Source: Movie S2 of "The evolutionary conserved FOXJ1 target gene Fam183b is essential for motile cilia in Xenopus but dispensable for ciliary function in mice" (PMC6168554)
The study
The authors examine where Fam183b (called fam183a in frogs) is expressed, where its protein localises and what it binds, and test its function by morpholino knockdown in Xenopus laevis embryos and by gene deletion in mice.

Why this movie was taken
It belongs to a set of three high-speed recordings of multiciliated cells of the embryonic skin at stage 33, one wild type and two from embryos injected at the 4-cell stage with a fam183a morpholino. This is one of the morpholino recordings. Which one is unsure: the file caption says splice-blocking (SBMO), the supplement's legend says translation-blocking (TBMO). Single greyscale panel, with no fluorescent marker mentioned or visible; the cilia are seen directly. Recorded at 600 frames per second and played at 0.05x real time. About half the frames in the file are duplicates. No clock or scale bar is visible.

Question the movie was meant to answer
What do the cilia of skin multiciliated cells look like, and how do they behave over time, in an embryo injected with a fam183a morpholino?

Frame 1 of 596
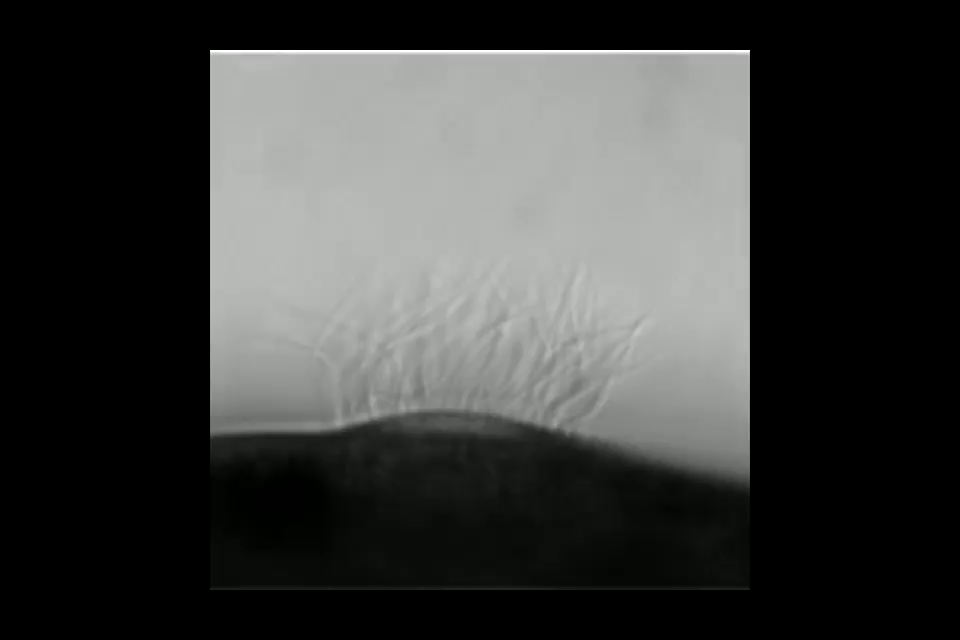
A multiciliated cell of the tadpole's embryonic skin is seen in profile, its apical surface doming out of the dark, yolk- and pigment-rich epidermis and carrying a dense tuft of motile cilia, visible unlabelled by their refraction. In such cells, roughly a hundred or more basal bodies dock under the apical membrane, each anchoring a 9+2 axoneme. Dynein arms slide the microtubule doublets to bend the cilium, normally around 20 times a second, in a fast, stiff effective stroke and a slower, curled recovery stroke. Basal bodies pointing the same way and neighbours beating slightly out of phase turn this into steady flow over the skin.

FOXJ1 switches on the motile cilia programme, and the experiment asks whether its target fam183a is needed for the cilia to form, align or beat. Here the cell has inserted into the epithelium and grown many long cilia, so ciliogenesis has not failed outright. The cilia do not share one posture, though: those at one edge bend outward, those at the opposite edge lean the other way, and many between them cross. That could mean poor alignment or coordination, or simply different phases of beating; one still cannot separate these, nor show whether they move. Nor does it show how much morpholino this cell inherited.

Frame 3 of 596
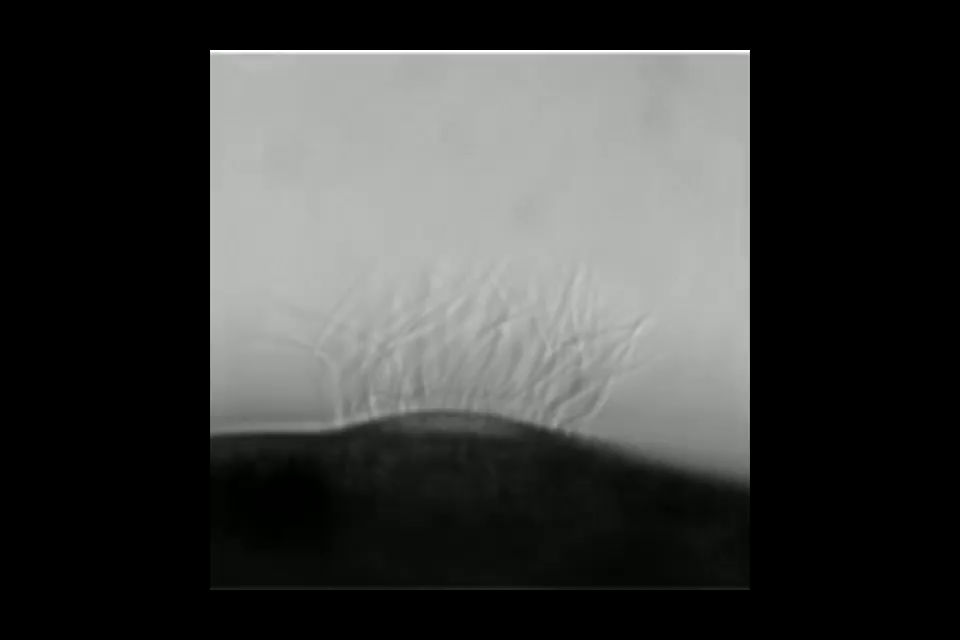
The cilia hold the same postures over this interval: the strongly bent ones at the cell's edge, the crossed ones in the middle and the splayed ones at the opposite edge all keep their shape from base to tip.

This is not yet evidence of paralysis. At 600 frames per second the interval covers only about 3 milliseconds, whereas a normal beat of around 20 per second lasts about 50 milliseconds. A cilium in the slow recovery stroke would barely shift in that time. One in its fast effective stroke might swing by ten degrees or more, so the lack of any such cilium in this dense tuft hints at stillness or slow beating, but only weakly, and the coarse image compression at the start could hide a very small movement. Whether dynein-driven bending is running normally, slowed or stopped after the morpholino needs tens of milliseconds to judge.

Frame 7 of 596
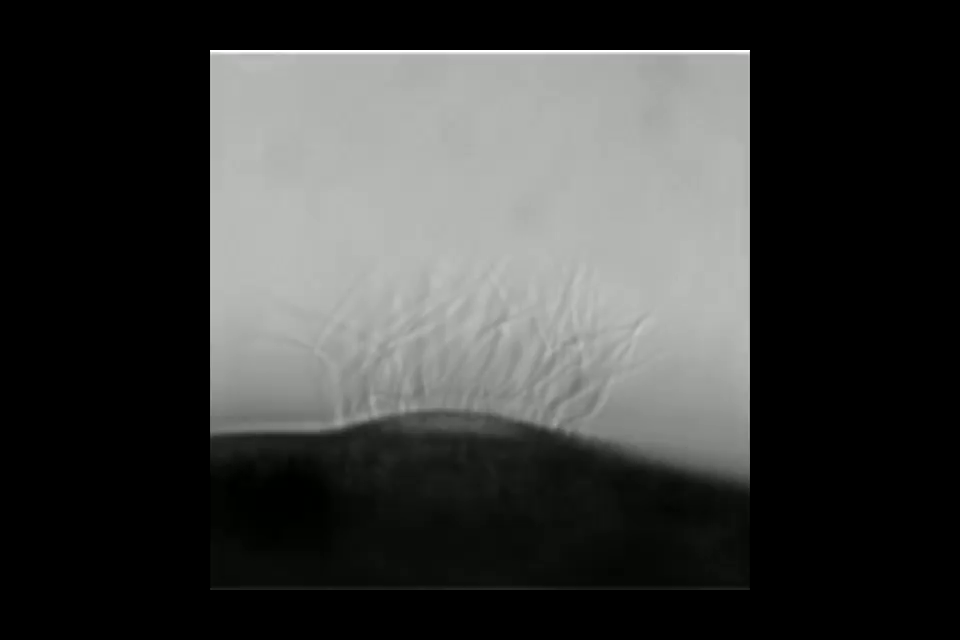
The cilia still show no bending beyond image noise: the hooked one at the cell's edge, the crossed shafts in the middle and the outward-leaning bundle at the far edge all keep their shape. About 7 milliseconds have passed since the last note and 10 since the start, roughly a fifth of a normal beat.

That strengthens the hint of stillness. At 20 beats per second, a cilium in its effective stroke should by now have swept through tens of degrees, and even recovering cilia should show their bend creeping toward the tip. Neighbours beating out of phase should put at least some cilia of such a tuft in the fast stroke. Probably dynein-driven sliding is very slow or stalled in most of these axonemes, leaving bends held in place. A pause shared by the whole tuft, or slow beating, remains possible until a full beat period has passed.

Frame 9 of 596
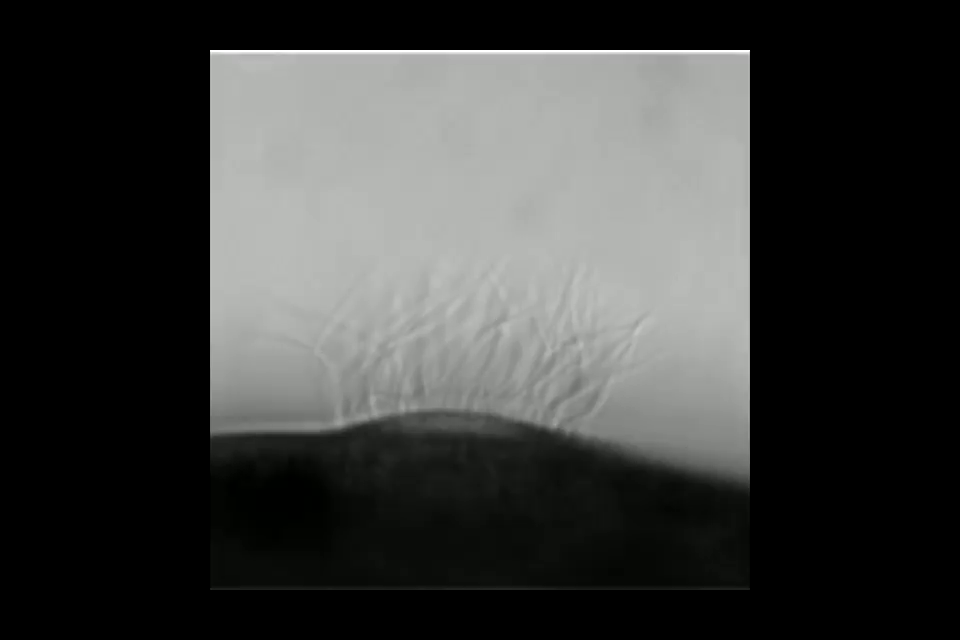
The tuft did not visibly change: the cilia crossing mid-tuft, those leaning outward at the edge and the sharp bends partway along some shafts all stay where they were. This interval adds about 3 milliseconds, bringing the total to about 13 milliseconds, roughly a quarter of a normal beat.

Still, no axoneme is passing its bend toward the tip, as an actively beating cilium should. This fits dynein-driven sliding that is stalled or very slow, but so short a record cannot exclude a slow beat or a brief pause. If these bends persist through a full beat period, the varied postures would be better read as resting shapes of immotile cilia than as phases of a beat.

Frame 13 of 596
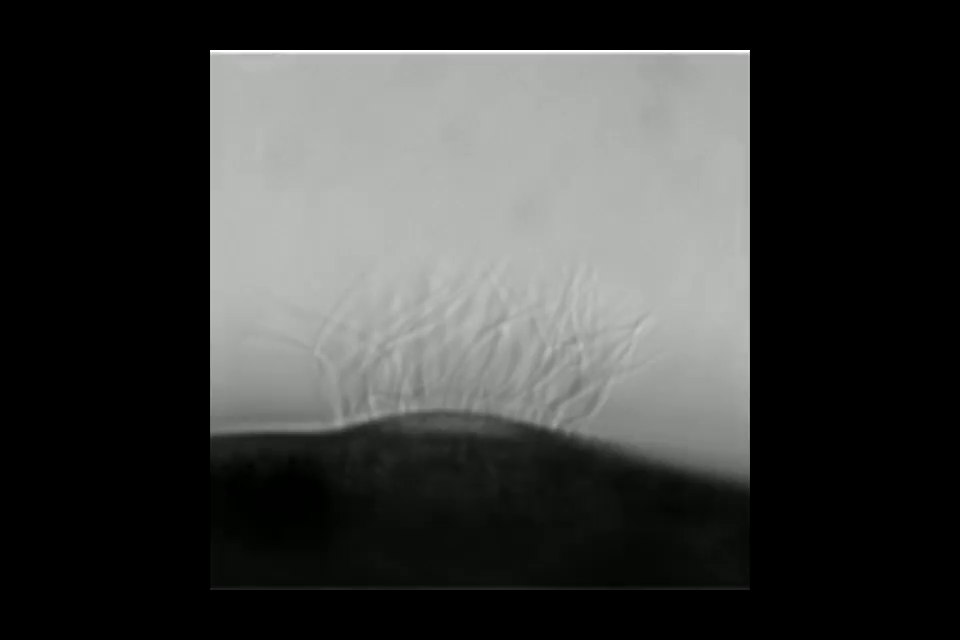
The tuft still shows no beating: the hooked cilium at the cell's edge keeps its kink in place, the crossing shafts keep their crossings and the splayed bundle keeps its lean. Some thin distal shafts near the splayed edge look crisper, but nothing swings with them, so I would not read this as bending.

The interval adds about 7 milliseconds, making 20 in all, or about two fifths of a normal beat. An effective stroke usually takes a minor part of the cycle, so some cilia in an actively beating, out-of-phase tuft should have completed one by now. None visibly has, which makes normal-speed beating across the tuft unlikely. Stalled or very slow dynein-driven sliding remains the best reading. A brief shared pause is still possible, and a small twitch could be lost where cilia overlap. Stillness alone cannot say whether dynein arms are missing, inactive or poorly regulated.

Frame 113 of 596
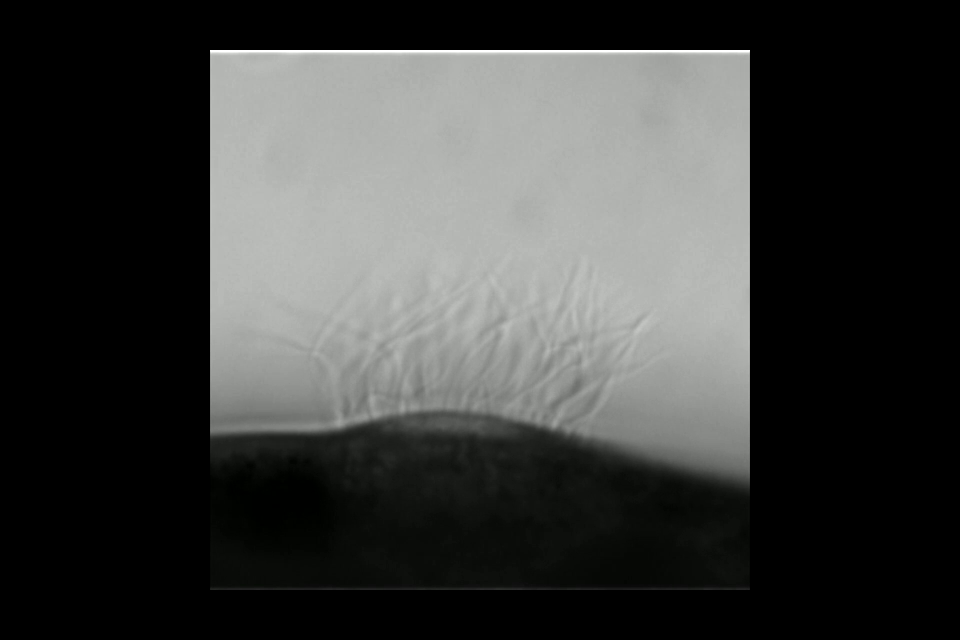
The cell's cilia have now held nearly the same mean shapes for several normal beat periods, so the varied postures are best read as resting shapes, not phases of a beat. About 185 milliseconds have passed, enough for three to four beats at 20 per second, and no cilium has made a stroke. The hooked cilium at the cell's edge, the crossings mid-tuft and the outward lean at the far edge all persist.

The tuft is not perfectly still, though. Shafts just inside the outward-leaning bundle tremble through about 2 per cent of the tuft's height, with a period near 15 milliseconds, and the hooked cilium wavers less regularly; mid-tuft shafts near their bases hardly move. The unequal motion rules out simple shaking of the whole embryo. It could be residual dynein activity too weak to propagate a bend, or thin shafts shaken by the water. The full stroke is therefore probably stalled across most of the tuft, so this cell should drive little flow. The long, anchored cilia suggest a failure of motility more than of assembly, but whether dynein arms are missing, inactive or locked cannot be seen here.

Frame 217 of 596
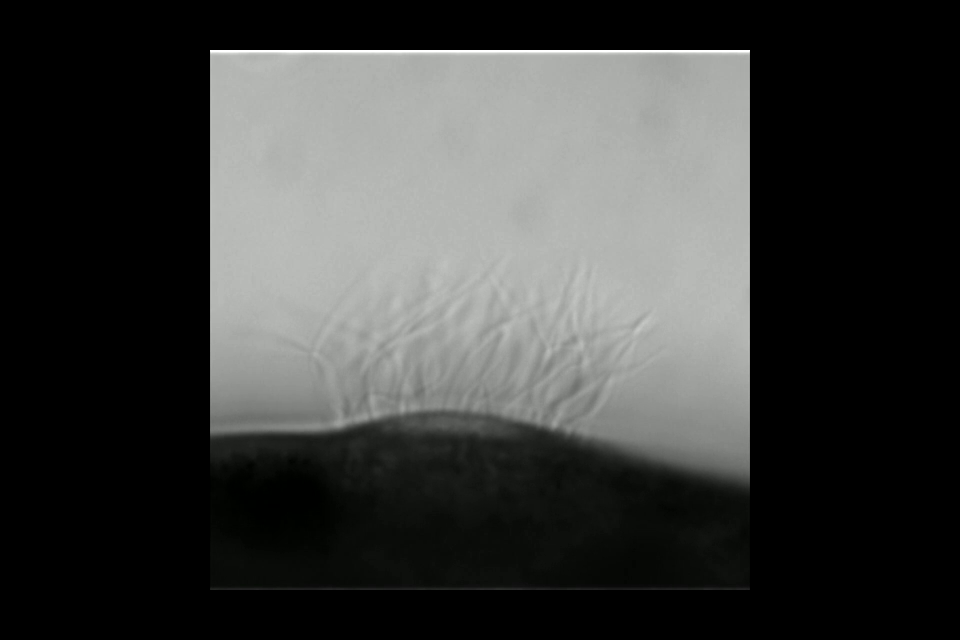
The cilia still do not make a beat stroke: the hooked cilium at the cell's edge, the long slanting shafts and V-shaped crossings mid-tuft and the outward-leaning bundle all keep their mean places. This adds about 173 milliseconds, making 360 in all, or about seven normal beats. What continues is the small, fast trembling of shafts just inside the bundle and the irregular wavering of the hooked cilium; neither grows into a stroke.

The persistent bends are informative, because a passive, elastic axoneme should relax toward its own resting shape. These cilia are therefore either naturally curved, propped against neighbours, or held bent by attached dyneins. Bends can be locked that way in ATP-starved axonemes from other systems, although the trembling means that any such lock is not rigid in every shaft. The cell stays anchored and intact, so general collapse is unlikely, but damage unrelated to fam183a cannot be excluded from this recording.

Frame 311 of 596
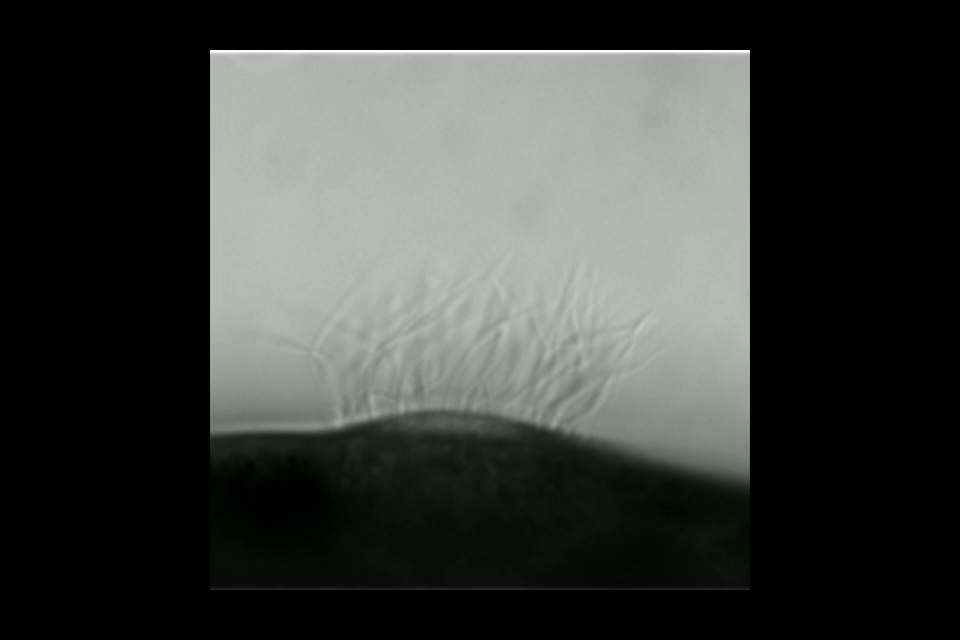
The tuft stays without a full stroke for roughly another 157 milliseconds, making about 515 in all or around ten normal beats: the hooked cilium at the cell's edge, the long slanting shafts mid-tuft and the outward-leaning bundle keep their bends. The epidermis begins to rise very slightly by the end of the interval and carries the tuft with it, which could account for crossings that look a little altered.

The shafts just inside the bundle keep trembling about every 15 milliseconds. Water couples neighbouring cilia closely, so a vigorous beater hidden in the tuft should rock the shafts beside it at the beat rhythm, near 20 per second. This trembling is much faster and tiny, so it does not look like the wake of normal beaters; residual dynein activity or passive vibration are both possible. Bend-propagating motility is probably stalled across nearly the whole tuft. This fits loss of motility after fam183a knockdown, but one cell cannot establish the cause.

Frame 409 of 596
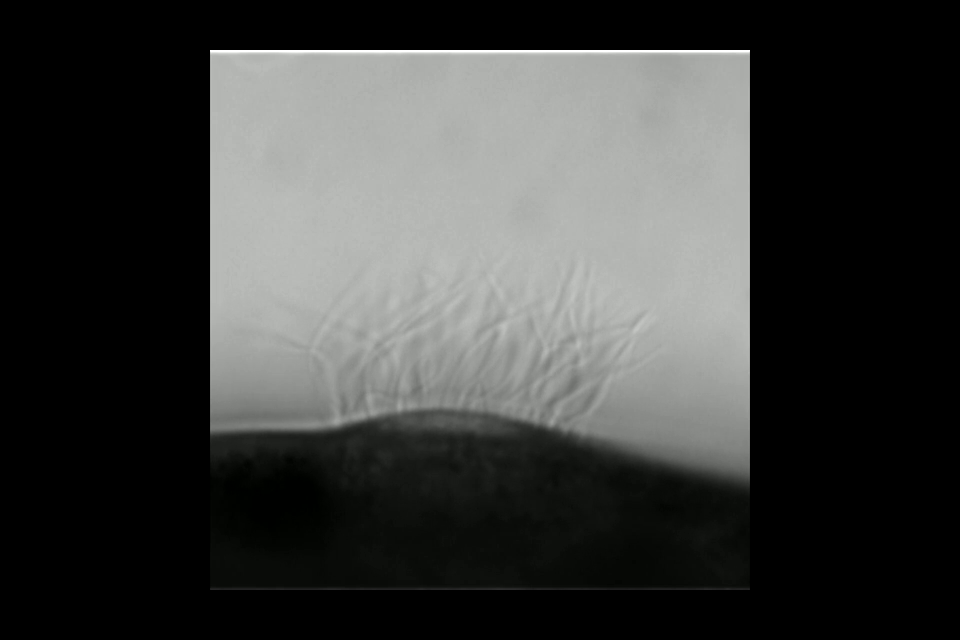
The tuft remains without a full stroke for another 163 milliseconds or so, making about 680 in all, or more than thirteen normal beats. The V-shaped crossing and outward-leaning bundle keep their shapes, and no shaft sends a bend toward its tip. A whole-tuft beat hidden by slowness would have to run below about 1.5 per second, so a modest slowing of dynein-driven sliding is no longer a good explanation.

Two kinds of small movement continue. The shafts inside the bundle keep trembling, and near the end of the interval the hooked cilium flicks a little inward and back within about 20 milliseconds, together with the shaft beside it; that could be a weak active twitch or a nudge through the water. More slowly, the epidermis rises by 1 to 2 per cent of the tuft's height and the tuft also shifts sideways, so the hooked cilium moves with its base and keeps its kink. The cilia still stand well off the cell, so their shafts probably retain stiffness; nothing here shows which part of the motor machinery is affected.

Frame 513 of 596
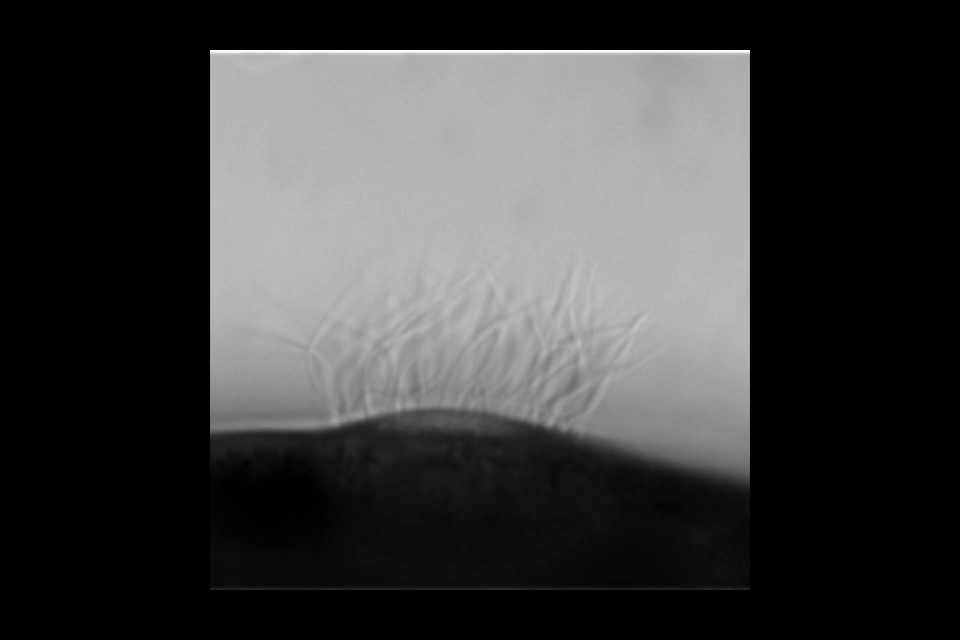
One cilium now swings, breaking the stillness. A bent shaft on the inner side of the outward-leaning bundle sweeps outward by roughly 30 to 40 degrees, stays against the bundle for about 10 milliseconds, and swings back to near its old posture, all within about 60 milliseconds and starting some 20 milliseconds into this interval. The bundle is pushed outward with it and springs back. The excursion lasts about as long as a normal beat, so at least this axoneme probably still has dyneins that can drive large bending, although it does so once and does not start a rhythm. A shaft held by its neighbours and suddenly released is less likely, since it would not readily return, but a push from something unseen cannot be excluded.

The rest of the tuft makes no stroke in this interval of about 173 milliseconds, which brings the total to some 850. The fast trembling inside the bundle continues, and the epidermis rises slightly further, carrying the hooked cilium outward and the bundle inward in the same direction. The defect therefore looks like failure to start or sustain beating in most cilia, not complete loss of bending in all of them. Lost flow remains an inference, because the faint spots in the water stay fixed and are probably dirt in the optics.

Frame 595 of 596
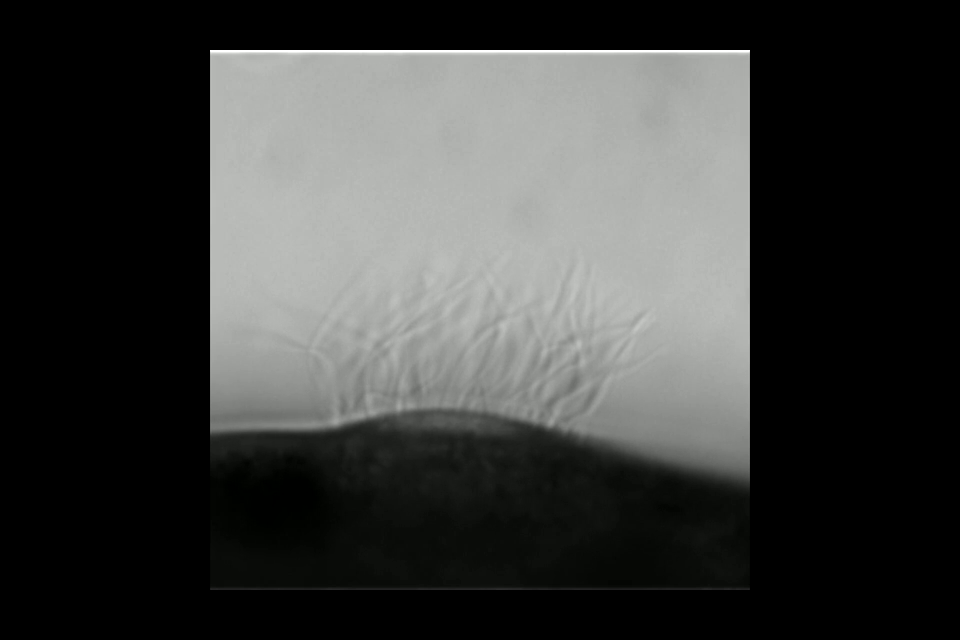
The tuft ends the recording almost at rest. This stretch adds nearly 140 milliseconds, making about a second in all, or around twenty normal beats, and no further stroke occurs in it. The hooked cilium keeps its kink, the V-shaped crossing and the long slanting shafts persist, and the shafts inside the outward-leaning bundle still tremble about every 15 milliseconds.

The epidermis settles back slightly, and the hooked cilium and the bundle return with it in the same direction, so this slow movement is passive carriage by the tissue. The trembling does not follow it, and differs from shaft to shaft.

Overall, this cell built and anchored many long cilia, but nearly all of them fail to beat, leaving only tiny vibration and the single out-and-back swing seen earlier. Dynein-driven bending is probably stalled or not sustained, with some capacity left in at least one axoneme. That fits a role for fam183a in motility more than in ciliogenesis. Whether the knockdown caused the arrest, and whether dynein arms are lost or merely inactive, needs more cells, rescue and axoneme ultrastructure.

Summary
A skin multiciliated cell docks many basal bodies under its apical membrane and grows a motile cilium from each. Dynein arms then slide the microtubule doublets, bending cilia about 20 times a second in healthy embryos to drive flow over the skin; in the wild-type recording of this set they beat about 18 times a second. In this fam183a morphant, the cell had inserted into the epidermis and carried a dense tuft of long cilia, but nearly all of them failed to beat.

Over the first 20 milliseconds (frames 1 to 13), no cilium swung or passed a bend toward its tip. By about 185 milliseconds (frame 113), three to four normal beats, the same kinks and crossings persisted, and they largely remained after a second (frame 595). Within that stillness, shafts just inside the outward-leaning bundle trembled about every 15 milliseconds through some 2 per cent of the tuft's height. Once, at about 0.70 to 0.76 seconds (frames 421 to 456), one bent cilium there swung outward and back, pushing the bundle. The slow changes were passive: the epidermis rose slightly from about 0.45 to 0.85 seconds, then settled a little, carrying the tuft. Times follow the stated 600 frames per second, since successive frames in the file are almost all distinct.

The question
The cell has many long, anchored cilia that stand off the surface in varied, crossing postures, and they behave as almost immotile. For this cell the movie answers clearly: about a second, or some eighteen wild-type beats, passes with tiny vibration and one isolated stroke, so a shared brief pause or modest slowing is unlikely. The stroke shows that the tuft is not wholly paralysed.

For fam183a function the answer is partial. The wild-type cell beats vigorously and rhythmically, which supports a motility defect. In the other morphant recording, cilia still oscillate, some at about 20 to 25 per second, with smaller motion than in wild type, so severity differs between morphant cells. One cell per condition and an uncertain morpholino identity cannot prove the cause, normal cilium length or number, or a permanent arrest.

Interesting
1. One cilium makes a single out-and-back swing lasting about as long as a normal beat, then stops. Its dyneins may work but fail to start or sustain cycling; a push from something unseen is less likely. Longer recordings would show how often such swings occur, and adding ATP to permeabilised cells would test whether the silent cilia can be driven.

2. The fast trembling is unequal between shafts, which argues against shaking of the embryo. It may be residual dynein activity that cannot propagate a bend, or passive vibration in the water; I am unsure. Blocking dynein with vanadate in permeabilised cells, and comparing with dynein-deficient cilia, would separate these.

3. The cilium at the cell's edge keeps a sharp kink, and cilia at opposite edges lean in different directions. The kink may be a locked, natural or propped bend; the leaning may be poor basal body alignment, since in other frog skin studies flow helps refine orientation, or elastic splaying over a dome. Electron tomography of axonemes and staining of basal bodies and rootlets would test these.

